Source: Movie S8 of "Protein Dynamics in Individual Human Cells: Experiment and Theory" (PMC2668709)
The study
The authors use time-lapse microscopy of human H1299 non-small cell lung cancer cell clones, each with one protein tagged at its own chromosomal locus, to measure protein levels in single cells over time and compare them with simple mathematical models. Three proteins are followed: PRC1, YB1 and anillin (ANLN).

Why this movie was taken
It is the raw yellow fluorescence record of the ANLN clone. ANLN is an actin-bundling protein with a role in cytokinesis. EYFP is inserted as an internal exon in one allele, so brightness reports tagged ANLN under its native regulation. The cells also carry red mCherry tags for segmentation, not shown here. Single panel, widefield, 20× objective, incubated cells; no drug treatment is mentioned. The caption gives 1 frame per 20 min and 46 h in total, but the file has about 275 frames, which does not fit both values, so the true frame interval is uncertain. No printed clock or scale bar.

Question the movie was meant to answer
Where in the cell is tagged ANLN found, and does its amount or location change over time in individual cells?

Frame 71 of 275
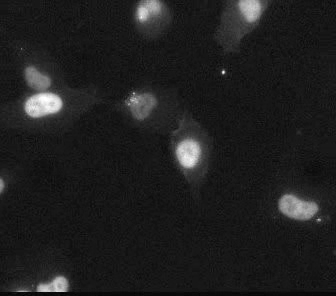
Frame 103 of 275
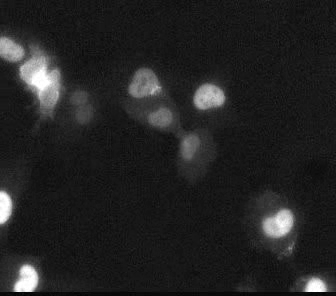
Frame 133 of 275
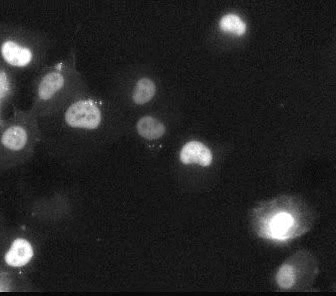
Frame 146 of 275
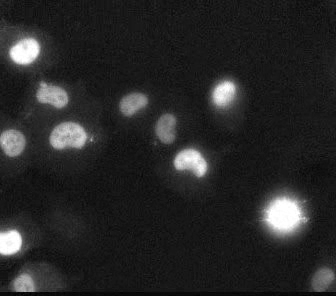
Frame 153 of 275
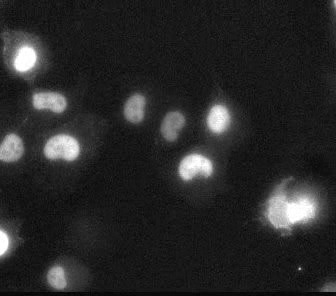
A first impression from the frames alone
A binucleate cell loses its ANLN and stays ANLN-low for most of a cell cycle without re-accumulating it. Two small nuclei are visible around frames 87-103. They fade through frames 110-126, and a faint, slowly drifting patch can be followed to about frame 191 with no recovery. The central daughters born at frame 81 clearly re-accumulate ANLN over the same period. The notes recorded the loss to frame 149 but not its persistence. Normal ANLN accumulation needs cell-cycle progression, so one inference is that this cell, perhaps after failed cytokinesis, sits in a long G1-like or quiescent state with APC/C-Cdh1 active. That would be notable because H1299 cells are generally described as p53-deficient, and p53 is a main route of tetraploid arrest. Simpler alternatives are a flat dying cell, a permanently defocused cell, or lost tag expression.

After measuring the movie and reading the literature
Binucleate cell loses anillin without regaining it
In one movie, one living cell with two nuclei lost nearly all of its tagged anillin and neither regained it nor divided before filming ended, while the only other two-nucleus cell noticed in that field kept its anillin; why is untested.

What is missing comes first. No cell-cycle marker, red channel or record of this cell's birth is available, so arrest, its cause and the role of p53 are untested, and the count is one cell in one field.

The observation itself holds and is longer than first stated. In the matching transmitted-light movie the cell enters from the top near frame 70 with two nuclei, thick and rounded, then spreads, crawls across the field and is still present at frame 275. It is flat, sharp and motile, so it is neither dead nor out of focus, and no mitosis was seen.

Nuclear EYFP falls from 115 at frame 77 to 20 at frame 130, 9 at frame 200 and about 4 at the end; empty areas give -0.3 +/- 1.2. Some of the early fall is flattening of a round cell. Among neighbours, 10 of 10 automated tracks that dipped and were followed for at least 15 more frames ended above their minimum, which argues against bleaching. The paper's timing is contradictory (46 or 92 h); cycle length suits about 10 min per frame, so the low period is about 26 h, roughly one neighbouring cycle.

Two results cut against a special role for binucleation. A mononucleate daughter born near frame 218 falls to 12 by the end, as deep and slightly faster; only the long absence of recovery is unusual, and that daughter cannot be followed further. And the other binucleate cell noticed, formed when two cells, probably sisters, lose their boundary at frames 227-229, keeps its anillin, about 95 to 119. It was watched for only about 46 frames and is not a matched control.

The best reading, at about 55%, is that the cell left the cycle: anillin normally falls after division and rises only as the cycle proceeds, and Anillin-eGFP marks cycling cells in fish. Against it, the cell arrived bright with no mitosis seen, and from about frame 191 its nucleoli turn pale and ring-like, which fits a general decline in expression, though most anillin had gone earlier. A slow cycler or loss of the tag also remain possible.

The paper does not report the cell; its ANLN figures, S7 and S8, show only cells tracked around division. Figure S1, an immunoblot, was not opened. Spontaneous quiescence and binucleate arrest are known, and p53-null binucleate fibroblasts can enter S phase. No clear repeat was seen in the PRC1 or YB1 overlays. This is one more example of a known kind.

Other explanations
(1) General decline of gene expression in a sick or senescing cell (about 25%): from ~f191 its nucleoli look pale and ring-like and its cytoplasm granular, while neighbours keep dark nucleoli. Against: most anillin was gone by f120-140, when nucleoli were still dark. Not decidable without mCherry. (2) Slow cycler that would re-accumulate after f275 (about 10%): cannot be excluded; the cell entered the field at an unknown cycle stage. (3) Loss or silencing of the tagged allele (about 8%): one allele is tagged; the protein would still have to be degraded, as the cell does not divide. (4) Different cell, debris, dead cell, defocus, bleaching (about 2%): argued against by transmitted light and by 10 of 10 dipping neighbour tracks that end higher. A field-wide loss of focus at f125-127 is brief and does not explain 150 frames.

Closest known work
Nearest opened: PMC2668709 (source; opened) - same reporter, anillin falls after division then rises; what is left is one cell that does not rise. PMC5249142 (opened, passages): zebrafish Anillin-eGFP marks cycling cells, lower in G1, higher in G2; same logic, different organism, no lasting loss in a binucleate cell. PMC554097 (opened, passages): binucleate fibroblasts from drug-blocked cytokinesis; p53-/- and p21-/- binucleate MEFs enter S like mononucleates, so two nuclei need not arrest p53-null cells; no anillin. PMC5608403 (opened, passages): spontaneously quiescent MCF10A cells keep cyclins A2 and B1 off; not binucleate, no anillin hit. Abstract only: PMC8703172 (spontaneous G0 of varying duration, prostate cancer cells), PMC12316910 (G2 damage, collapse to an arrested tetraploid G1). Anillin as an APC/C-Cdh1 substrate is recalled, not opened. The 5 searches run returned no paper on spontaneous lasting anillin loss in a binucleate p53-null cell; that is a narrow search. Left as new: a single-cell example only.

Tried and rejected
Dead cell, debris, misidentification, permanent defocus. Bleaching, rescaling, duplicated frames. Special depth or speed of loss: rejected, since a mononucleate daughter falls as deep and slightly faster. Two nuclei as sufficient cause: not supported, 1 of 2 noticed cells loses anillin. Repeat in PRC1 and YB1 overlays: not established. The mononucleate keyframe at f250 had a coordinate error (x=535) and gave no value; f245 and f255 are exact keyframes and are unaffected. Not done: total-cell fluorescence, systematic binucleate count, mCherry.

